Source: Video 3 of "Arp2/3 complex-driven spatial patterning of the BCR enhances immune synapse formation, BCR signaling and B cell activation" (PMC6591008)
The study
The authors image mouse B cells meeting antigen, either on the surface of living antigen-presenting cells or fixed to glass, and test what the Arp2/3 complex, which nucleates branched actin, does in actin organisation, B cell receptor organisation, signalling and activation.

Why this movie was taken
It is part of the basic description of untreated cells, with a rigid antigen-coated surface for comparison with B cells on antigen-presenting cells. A20 mouse B-lymphoma cells express F-Tractin-GFP, which binds F-actin (shown in grey; brighter means more F-actin). They were added to a glass coverslip coated with anti-IgG antibody, which stands in for antigen. The view is the contact site with the coverslip, in one panel, by Zeiss Airyscan microscopy at 37°C. Images were taken every 2 s; the printed clock (min:s) runs from 00:00 to 09:58. Each image appears about twice in the file. No scale bar is shown. The thin green line at the right edge is not explained.

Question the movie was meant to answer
How do F-actin and the cell outline behave over time at the contact with an immobilised antigen surrogate?

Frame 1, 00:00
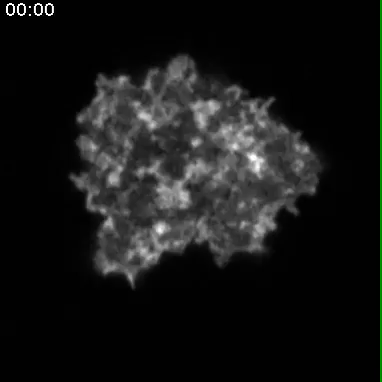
An A20 B cell is pressing its membrane onto anti-IgG fixed to glass, which crosslinks its IgG-type B cell receptors much as antigen would. In B cells generally, receptor signalling through Syk, Btk, Vav and Rac activates WAVE and the Arp2/3 complex, which nucleates branched actin that pushes the membrane outward. The cell thereby engages more antigen, and on many surfaces it later forms a peripheral actin ring around an actin-poor centre, with inward actin flow helping to gather receptor microclusters. Here the ligand is immobile, so receptors bound to it should be hard to drag inward. The movie asks how actin and the cell edge behave under that constraint.

At clock zero the cell already has a broad contact, so attachment and early spreading probably came before recording. F-Tractin reports F-actin across the whole contact, as a mesh with dense foci scattered through the interior as well as near the edge. The cell has not built a continuous peripheral ring or one cleared centre; only small actin-poor gaps separate the patches. Its margin is uneven, with short pointed spikes, rounded lobes and a notch between two lobes, suggesting that protrusion is organised locally. A single frame cannot show which parts are extending or retracting.

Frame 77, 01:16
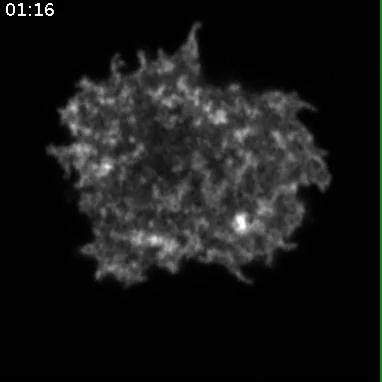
The B cell is still spreading, turning over its actin network as it enlarges the contact. Its margin has advanced on several sides, and the notch between the two lobes has gradually filled in, so more receptors can probably reach immobilised anti-IgG. Advance is local rather than a uniform wave: spikes come and go around the edge, while one broad lobe narrows into a long, tapered protrusion after about 00:52. Arp2/3-branched networks probably drive the broad lobes and bundled filaments stiffen the spikes, but F-Tractin cannot tell these apart.

Inside, the original brightest foci disperse within tens of seconds. The large central patch fades more slowly, leaving the middle dimmer and more finely meshed, though not cleared. A focus near one margin appears by about 00:38 and is the brightest at 01:16. Local disassembly and new assembly could explain this without actin flowing outward. An actin-poor centre may be starting to form, but there is no continuous peripheral ring.

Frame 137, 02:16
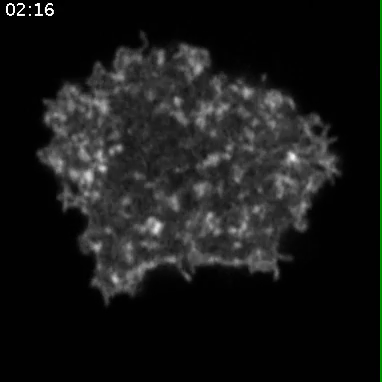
The B cell is still enlarging its contact at an undiminished pace, by about 13% in this minute, as it switches from probing with spikes towards filling out broader lobes. Thin, probably bundled projections lengthen around the margin until about 01:46. Most then shorten, and by 02:16 wider, patchy lobes occupy several of the same sectors, including the base of the long tapered protrusion, consistent with branched assembly filling in around them. Along one side, a thin actin-rich edge forms a concave arc between two outer corners from about 02:06. This is probably membrane and cortex under tension between adhesive sites, though myosin activity is not shown.

Actin thins out over a wider interior region, placed off-centre, leaving discrete foci as well as fine mesh. The site of the brightest focus at 01:16 stays lit in the same place until about 02:06, then fades, while a neighbour brightens. That favours local assembly and disassembly at this site, perhaps at receptors held by immobile anti-IgG. The network nearer the margin creeps inward only slowly, by about 1% of the contact's width per minute. Foci gather toward the margin, but no continuous ring has formed.

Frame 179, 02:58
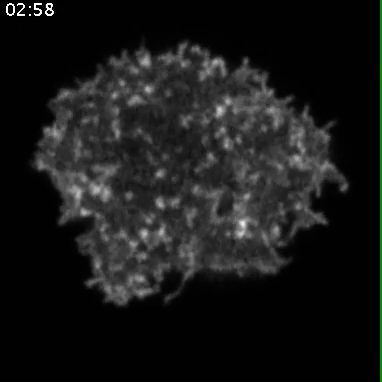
The B cell keeps enlarging its contact, by about 5% in 42 s, somewhat more slowly than before, with local advances outweighing local losses about threefold. The rounded lobes along one side merge into a smoother arc fringed with short spikes. On the opposite side, a thin projection lengthens until about 02:38 and persists, while curved projections elsewhere leave new indentations. The switch from spikes to lobes noted earlier was therefore temporary and local. Part of the concave edge also advances slightly and broadens into a diffuse actin band, probably through new branched assembly, so tension alone does not explain that edge.

The off-centre actin-poor region persists, dotted with small foci. Beside it, a dense field of foci thins after about 02:38, leaving strands and a few bright patches. Elsewhere, the site that held the brightest focus at 01:16 and dimmed around 02:20 lights up again from about 02:30 and holds its position through 02:58. Repeated assembly at one fixed spot suggests something anchored there, perhaps receptors on immobile ligand, though receptors are not imaged. There is still no continuous peripheral ring.

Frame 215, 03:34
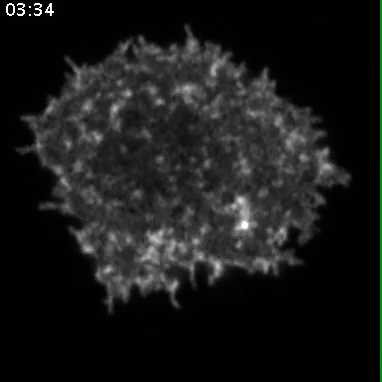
The B cell is spreading steadily while filling gaps in its margin, gaining about 5% in 36 s, so the contact is now about one and a half times its starting area. The notch between the side lobe and the lower lobe becomes shallower by about 03:16. Beside it, the dense actin patch loosens into streaks by 03:10, then into separate foci that fade, as would happen if a branched network was dismantled and reused while the edge advanced. Thin spikes, probably bundled filaments, emerge around the smoother margin from about 03:16. One on the opposite side broadens into a small lobe by 03:34, so some spikes may guide later lobe growth.

The actin-poor interior is broader and its remaining foci are weaker, while actin stays stronger in a patchy, incomplete outer zone. The recurring inner focus holds its place throughout, brightening and elongating from about 03:22. Another cluster spreads locally after 03:22. Both suggest sustained local assembly, possibly at anchored receptors. The diffuse band at the concave edge thins again, leaving short projections, so its advance was transient.

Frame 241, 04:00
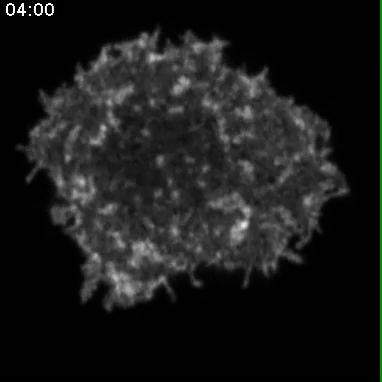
The B cell is still enlarging its contact, by about 3% in 26 s, while reorganising actin around the central clearing. The actin-poor region is now more sharply bounded: a curved strand assembles along one side by 03:44, lengthens until about 03:52, then breaks into patches, while short actin-rich segments gather on the opposite side by 04:00. The strand could be a bundled, contractile arc; in other B cells on anti-IgM-coated glass without ICAM-1, such arcs are sparse and transient (PMC9142150). It could also be simply linked branched patches; myosin is not shown. The boundary is still interrupted, and the outer zone is not a continuous ring.

One small focus inside the clearing keeps its place throughout, so the centre is not flowing, whereas the outer network creeps inward by a little over 1% of the contact's width per minute. The dense actin in the lower lobe condenses into a compact focus by 03:48, then spreads, and a second patch builds nearer the lobe's edge from 03:56, probably through fresh nucleation. The long-lived bright focus fades somewhat and broadens, with a curved extension beside it. At the margin, spikes are replaced locally, and a small lobe forms where one spike stood, consistent with spikes sometimes preceding lobes.

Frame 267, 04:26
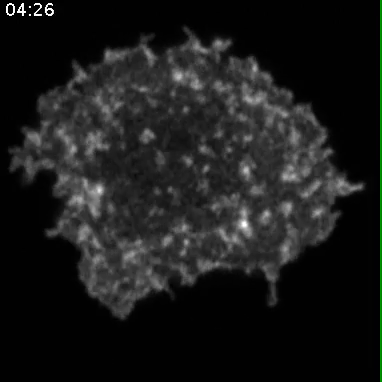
The B cell is gaining contact, about 4% in 26 s, as it converts parts of its spiky margin into continuous lobes. In the lower lobe, the gap between two prongs fills by about 04:10, leaving a rounded, evenly meshed sheet, probably through branched assembly between them. The lobe's actin meanwhile drifts toward its base until about 04:14, then disperses, as expected if new assembly at the edge pushes older network back as retrograde flow. Turnover in place therefore does not explain everything near the edge.

The side lobe pushes out with an actin-rich rim by 04:14, then frays into spikes by 04:26, so lobe formation is reversible. Opposite, a thin spike extends by 04:10, then thickens at its base, again suggesting that spikes can seed broader protrusion.

Actin at the clearing's edge breaks into separate foci, making a stable contractile arc less likely. A patch there condenses into a bright focus from about 04:14, while a focus inside the clearing brightens nearly in place. The clearing persists without a continuous peripheral ring.

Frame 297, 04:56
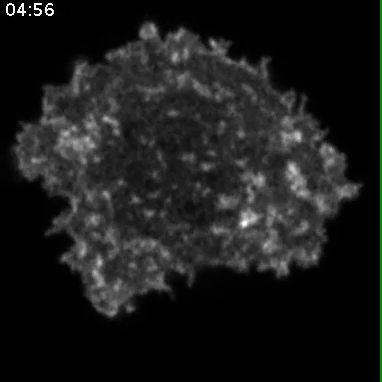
The B cell gains about 3% in contact over 30 s by trading spikes for lobes, and it reinforces actin in patches rather than around the whole margin. The long, thin projection at one end of the concave edge collapses within about 16 s. By 04:56 the neighbouring margin has advanced into a broad, short-pronged lobe, so protrusion there widens without reaching the spike's former tip. The side lobe also changes from frayed to rounded after 04:42, probably through renewed branched assembly. Its reversal within half a minute suggests repeated local cycles of growth and collapse.

Inside, one focus at the clearing's edge fades by 04:42, while the brightest focus holds its position, then sprouts a side extension by 04:52. An elongated patch assembles near the opposite margin from about 04:46. The anchored focus fits nucleation near fixed receptors, but the outer network around it now drifts inward at about 2% of the contact's width per minute while the clearing's centre stays still. A patchy arc bordering the clearing thins into strands, leaving weaker actin between it and the edge, so the actin-rich border is still not a stable, continuous ring.

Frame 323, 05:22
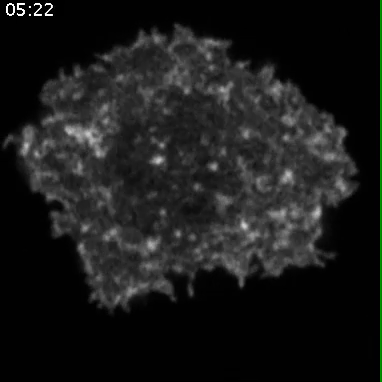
The B cell is assembling compact actin foci inside its actin-poor centre while larger patches nearer the edge break down; the contact gains only about 1%. One focus appears in the clearing by 05:10, holds its place and dims by 05:22 as a neighbour brightens; another, dim at first, flares in place from 05:14 to 05:18. These stationary flares point to local nucleation and disassembly in the centre rather than delivery by flow, even though the outer network keeps drifting inward at about 2% of the contact's width per minute. In other B-cell work, such foci depend on Arp2/3 and have been linked to antigen extraction, though they also form without receptor stimulation (PMC6917489); an extraction role is only a guess here, where the ligand is fixed to glass.

The long-lived focus at the clearing's edge shrinks to a point, and the elongated patch near the opposite margin curves, then condenses. In the adjacent lobe, strands briefly enclose a dimmer area around 05:10 before fragmenting, probably a short-lived local rearrangement. At the margin, the side lobe sends out a thin projection from about 05:14, while gaps between spikes on the opposite side fill into a smoother edge.

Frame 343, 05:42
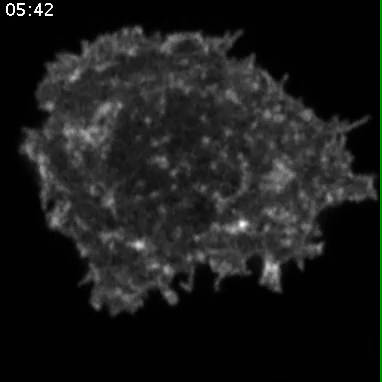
The B cell is building protrusions from its existing spikes, and its contact grows by nearly 4% in 20 s, with advances about twice the losses elsewhere. On the lower margin, two slender prongs separate by 05:26, curve toward each other by 05:32, and are bridged into one blunt, actin-rich protrusion by 05:36. That is the clearest case so far of actin filling in between spikes, probably by branched assembly, though membrane joining the prongs would look similar. The pointed corner of the neighbouring lobe lengthens and becomes square-ended by 05:40, while the edge beside it smooths into a concave arc, perhaps under tension.

Inside, the focus within this lobe brightens and compacts until about 05:30, then spreads into a dim, diffuse patch, as would happen if nucleation stopped and the network came apart. The long-lived focus brightens again in place. The brightest focus in the clearing dims within seconds but stays where it was. A curved strand assembles along the clearing's border by 05:40, so such strands recur but have so far been transient.

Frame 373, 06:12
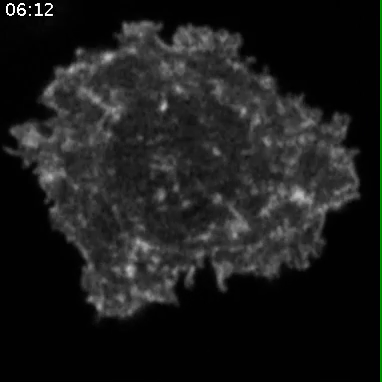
The B cell is filling gaps in its margin by joining neighbouring protrusions, making the contact more compact even as its longest corner draws back. The blunt protrusion on the lower margin meets the adjacent lobe by 05:48, enclosing a small gap that closes by 05:58. In the concave edge, a slender projection arches across by 06:02, narrows the space to a slit by 06:08, and leaves continuous actin-bearing contact by 06:12. Branched assembly probably fills behind these bridges, though lateral folding could contribute. Tension therefore does not hold the concave edge in place. The square-ended corner shortens and widens into a rounded front, while spikes on the upper margin give way to two lobes after 06:02.

Inside, the brightest focus splits by 05:52, then spreads and dims, while another strengthens nearer the edge after 06:02. The strand at the clearing's border is already breaking up by 05:48. The outer network now flows visibly inward, at about 3% of the contact's width per minute, while foci in the clearing stay put; edge assembly matched by this flow would explain a margin that is busy yet gains almost no area. The clearing is still surrounded by patches rather than a continuous ring.

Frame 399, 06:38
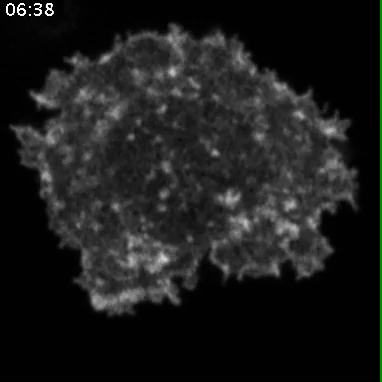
The B cell is reinforcing actin at the bases of its lobes while reshaping their edges, with little net change in contact area. Beside the lower corner, the brightest patch disperses by about 06:22 as the long-lived site nearer the clearing flares again. That focus stays nearly in place until about 06:30, then spreads and dims, while neighbouring patches build. One small focus inside the clearing also persists throughout without moving. These fixed sites stand out against an outer network that keeps flowing inward at between 2% and 3% of the contact's width per minute, so they are probably anchored from below rather than carried.

From about 06:30, the adjacent margin becomes a rounded lobe with an actin-poor middle between its rim and dense base. The indentation beside it deepens, so gap filling is reversible from sector to sector. On the upper margin, the two lobes join by 06:22, probably through branched assembly between them, then grow spikes. The lower lobe builds a thick actin band along its edge by 06:34 without advancing, perhaps through ruffling or compaction during slight retraction. No continuous ring forms.

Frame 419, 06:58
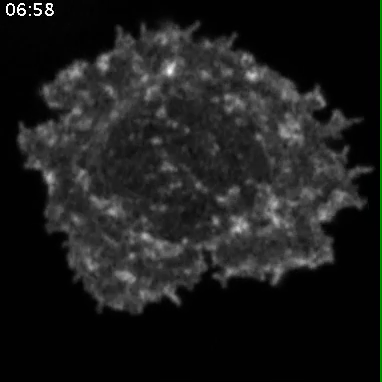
The B cell is consolidating neighbouring lobes into wider sheets, while its actin-poor centre becomes more clearly set off from the outer zone. Beside the lower corner, the notch between two lobes closes by 06:46. The joined lobe then keeps a dim middle between a thickening actin rim and a focus-rich base. Its network drifts from rim toward base at about 3% of the contact's width per minute, so the base may gather actin made at the membrane as well as nucleate its own.

The base is itself turning over: one patch breaks up by 06:46 and a streak builds nearby by 06:56, while another focus stays almost in place throughout. A patch near the side margin flares at 06:48, then loosens, and a focus near the upper margin brightens without moving. The lower lobe's thick edge band disperses with little forward advance, so it was transient, perhaps a ruffle. Faint curved strands line parts of the clearing, but the surrounding zone is still patchy, not a true ring.

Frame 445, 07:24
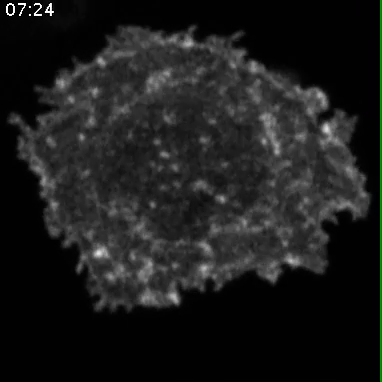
The B cell is joining its spiky side margin into a continuous lobe while redistributing actin from patches into thinner lines near the edge and the clearing. Opposite the side lobe, the spaces between separate prongs fill from about 07:08, and by 07:20 a smoother front with an actin-rich rim spans them, probably through branched assembly between bundled spikes. The notch between the two lower lobes also closes by about 07:08. Next to the new front, a spike gives way to a rounded, bright-rimmed knob by 07:16, perhaps a small ruffle or bleb; membrane is not imaged.

Inside this sector, the large patch breaks up by 07:08 and a streak forms along the clearing's border by 07:20, while the bright focus near the upper margin disperses. A focus in the lower lobe brightens by 07:08 and stays in place, and small foci persist in the clearing, so local turnover fits these sites, whereas the belt outside the clearing keeps drifting inward. Thin rims now line longer stretches of margin, closer to a peripheral band but still not a continuous dense ring.

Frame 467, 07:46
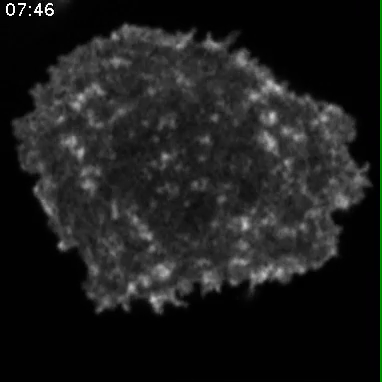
The B cell is spreading again, gaining about 3% in 22 s as it fills the remaining gaps in its margin and rounds its outline. Next to the bright-rimmed knob, the notch closes by about 07:36. Opposite, a cleft between two spiky lobes remains open until then, but fills by 07:46, leaving a broad, evenly meshed sheet. The lower corner lobe advances between 07:32 and 07:40 as a smooth front with only a thin actin rim, narrowing the neighbouring indentation. This looks like sheet-like protrusion driven by branched assembly that outpaces the inward flow behind it. The front then roughens, while separate spikes along the lower margin give way to a thick actin band.

Inside, the streak beside the clearing stays in place but condenses into compact foci by 07:46. New foci build on the opposite side from about 07:36 as the bright one in the lower lobe fades. Small foci persist inside the clearing, so local turnover still fits best there, while the outer belt drifts inward at close to 3% of the contact's width per minute. The surrounding zone now has patches on most sides, but remains a broken belt, not a continuous ring.

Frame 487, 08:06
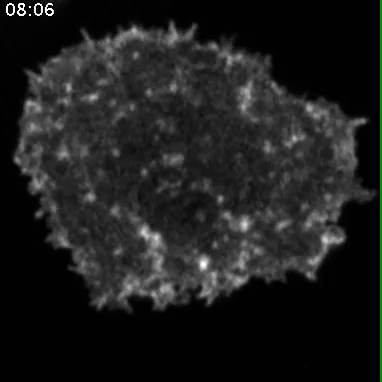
The B cell is putting spikes back along margin it had recently smoothed while still gaining contact, about 2% in 20 s. From about 07:56, thin, probably bundled projections reappear over much of the margin, so the smooth rim was another temporary phase. The thick actin band along the lower margin loosens by 08:00, and beside it the edge draws back into a shallow concave rim with brighter actin, suggesting that this band marked ruffling or compaction rather than sustained protrusion. At one end of this rim, a projection extends by 07:54, curls by 08:00 and becomes a rounded, bright-based knob, perhaps a folding ruffle. Farther along, a cleft fills by 08:04 behind a broad, diffuse actin front, consistent with branched assembly.

Near the lower margin, a focus that had been dim brightens strongly from 07:54 and is intense by 08:06, almost in place, while another beside the clearing persists throughout. The foci along the clearing's opposite border merge into a thick streak. These sites fit local nucleation, although the outer network around them still drifts inward, and actin remains in a patchy belt.

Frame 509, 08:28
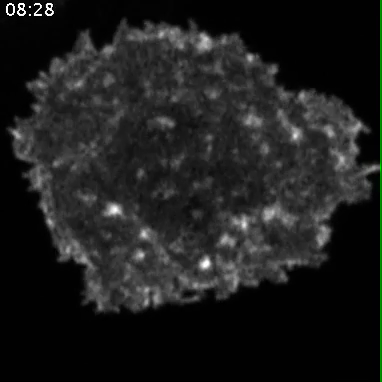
The B cell is turning one tapered projection into a sheet while neighbouring margin pulls back, so its contact area stays about the same. On the side margin, the projection rounds into a knob by 08:10 and broadens into a diffuse lobe by 08:18, probably through branched assembly. From its corner, a thin, probably bundled spike then extends by 08:22, so spikes can arise from lobes as well as precede them. The broad actin front beside it indents by 08:18 and breaks into patches. The bright-based knob farther along loses its hollow look by 08:18 and shrinks, consistent with a collapsing ruffle. The concave rim below it fills forward, then settles into a straighter edge with a thin actin band.

Inside, the streak beside the clearing breaks into separate foci by 08:22 as a neighbouring focus flares. The focus near the lower margin stays bright and stationary. An elongated focus builds within the clearing, again favouring local nucleation in the centre. The outer network now flows inward at its fastest so far, over 3% of the contact's width per minute, which would cancel edge assembly and fits the halt in spreading. The outer belt remains broken.

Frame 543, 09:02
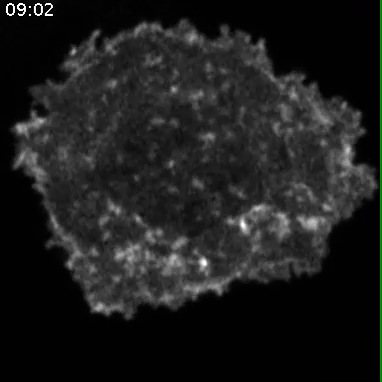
The B cell is widening its actin-poor interior and separating it from a ruffling outer fringe, while its contact area stays about the same. Toward the spiked lobe formed after 08:18, interior foci disperse between 08:46 and 08:56, leaving fine strands and more actin near the edge. By 08:56 a thin, smooth actin arc lies just inside much of the upper margin, with short, uneven protrusions beyond it. In part of this margin it is a former edge: the actin rim stays where the boundary stood while a new lobe grows ahead of it from about 08:50. Bundled filaments at the base of a branched-actin fringe could still form other parts. It is the closest approach yet to a peripheral ring, but by 09:02 it is visible only in segments.

The spiked lobe keeps its spike until 08:56, then a rounded sheet occupies the base. On the lower margin, a small enclosed gap fills by 08:52.

Foci beside the clearing join into a streak, which becomes a curved cluster. Another patch cluster builds in the lower lobe as a neighbouring bright focus fades. The focus near the lower margin still holds its place, although the surrounding belt drifts inward, as would an assembly site anchored from below.

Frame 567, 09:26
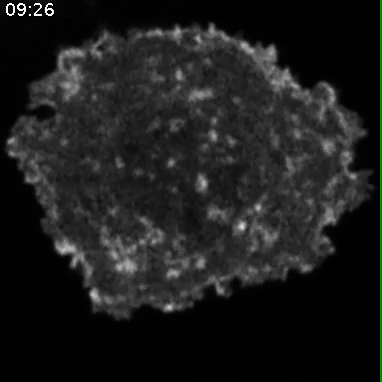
The B cell is collapsing part of its ruffling fringe onto the actin arc beneath it, while its contact area stays about the same. On the upper margin toward the recently spiked side lobe, the fringe draws back by 09:14, and by 09:26 the edge carries a thick, nearly continuous actin rim, probably compacted network plus new assembly. Actin at this edge moves inward faster than in the belt behind it, so material should pile up there. Elsewhere protrusions curl: a spike near the side margin bends into a hollow-looking knob between 09:18 and 09:26, as a folding ruffle would, and on the opposite side a slender projection arches over a cleft. That side lobe's sheet frays again.

Inside, the curved cluster beside the clearing breaks up by about 09:14, leaving one bright focus in place. The long-stable focus near the lower margin loses about half its brightness after 09:10 without moving, but stays well above its surroundings, so assembly there weakens without the site being lost or carried inward. Within the clearing, two foci strengthen nearly in place by 09:22, favouring local nucleation. The peripheral band remains incomplete.

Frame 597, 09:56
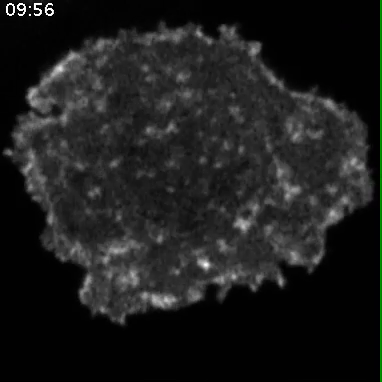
The B cell is exchanging territory between neighbouring margin sectors, so its contact area stays roughly steady. On the upper margin toward the recently frayed side lobe, the fringe keeps collapsing and the edge draws back into a smooth concave arc with a thin actin rim by 09:52, probably under tension between adhesive sites. Next to it, the hollow knob flattens into a continuous rim and the notch beside that lobe fills by 09:42, leaving one broad, rounded lobe, consistent with branched assembly. Opposite, the cleft narrows to a slit without sealing, and a thick actin rim builds above it.

Inside, fine, probably bundled strands appear at the clearing's border by 09:32. A focus builds at the end of one by 09:36, then stretches into a streak, so the strands may organise local assembly. The brightest focus in the clearing fades where it stood, while the long-lived focus near the lower margin, half-dimmed before, recovers by about 09:36 in the same place, so assembly recurs at a fixed site. Ten minutes in, the cell keeps an actin-poor centre, where foci flicker in place, inside a broken, constantly rebuilt outer belt that flows inward rather than a stable ring.

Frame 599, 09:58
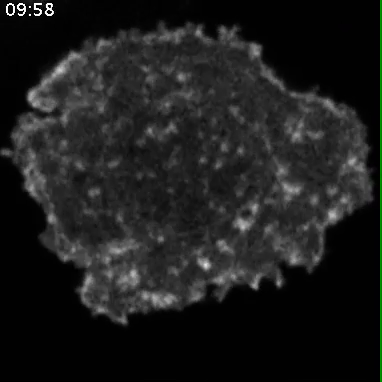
The B cell is still remodelling its margin in the final 2 s, too short a step for its overall contact to change noticeably. On the side away from the broad rounded lobe, the small pocket at the inner end of the cleft narrows as the lobe above it rounds out, probably by local branched assembly, but a slit remains open. A thin spike nearby reaches slightly farther out, and farther along that margin a faint, smooth flap extends beyond the actin-rich edge. It may be a young, sparsely filled sheet; whether it would have lasted cannot be known.

Most interior foci hold their places, and a small loop of foci bordering the clearing shows its actin-poor middle more clearly. On this rigid anti-IgG surface, then, the cell has doubled its contact in ten minutes while continually rebuilding its edge, spreading steadily for nearly six minutes and haltingly afterwards. It ends with an off-centre actin-poor region dotted with stationary foci, inside an incomplete outer belt whose network came to flow inward. F-Tractin alone cannot show whether Arp2/3 builds these foci or whether receptors lie beneath them.

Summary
A B cell that binds immobilised anti-IgG probably signals through crosslinked receptors to actin assembly, which pushes its membrane over more ligand. This A20 cell was already attached at 00:00, with actin foci throughout its contact. It then spread almost continuously: the contact was 1.4 times its starting area by 02:16, 1.6 times by 04:00, and double by 09:58. Growth paused from about 05:50 to 06:40, resumed between 07:20 and 08:10, and was slow after 08:20.

Its margin never settled. Spikes, probably bundled filaments, and broader lobes, probably branched networks, replaced each other within tens of seconds. Gaps between protrusions filled (05:36, 06:12, 07:20) and others reopened. From about 02:16 an off-centre actin-poor region emerged, clearly bounded by 04:00. Two zones then behaved differently. Foci in and beside the clearing brightened and faded in place. The outer network crept inward at first, about 1% of the contact's width per minute before 03:00, and at 2–3% per minute from about 06:00. A thin arc (08:56) and thicker rims (09:26) approached a peripheral ring without completing one.

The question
The movie largely answers this for one cell. The outline expands twofold while its edge protrudes, retracts and fills gaps (00:00, 04:00, 06:12, 09:58). F-actin changes from scattered foci to a patchy, inward-flowing outer belt around an actin-poor interior that still holds stationary foci (04:00, 08:06, 09:58). Bleaching does not explain the clearing: total F-Tractin signal in the contact rises by about a third while the centre dims to about half.

Initial contact was not recorded, and without a scale bar spreading and flow cannot be given in real units. Receptors and Arp2/3 are not imaged here. In the study's companion anti-IgG movies, one cell with the Arp2/3 inhibitor CK-666 shows no such flow and one with its inactive analogue does. The comparison with antigen-presenting cells needs other movies.

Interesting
1. Spikes sometimes seed lobes: two prongs curved together and were bridged at 05:26–05:36. Bundled filaments may template branched assembly, although membrane joining could look similar. I am moderately sure of the sequence, less of the mechanism. Image Arp2/3, fascin and membrane together, and add CK-666 during recording.

2. Some sites stay fixed and light up repeatedly although the outer network flows. One beside the clearing recurs from about 00:40 past 06:20, dimming near 02:20 and 06:10; another near the lower margin is intense by 08:06, halves by 09:24 and recovers by 09:36. They could mark receptor clusters on immobile ligand, endocytic attempts or podosome-like adhesions. I am confident they stay put, unsure of their identity. Image receptors, clathrin and vinculin, and compare fixed with extractable antigen.

3. The inward flow strengthens as spreading slows, as if edge assembly increasingly drives flow rather than advance. Smooth concave edges (02:06, 09:52) hint at tension, but part of the inner arc (08:56) is a former edge outgrown by a new lobe; on anti-IgM alone, other B cells form only sparse, transient actomyosin arcs (PMC9142150). I am confident of the flow, unsure of its motor. Image myosin IIA, inhibit it, and measure traction on soft gels.

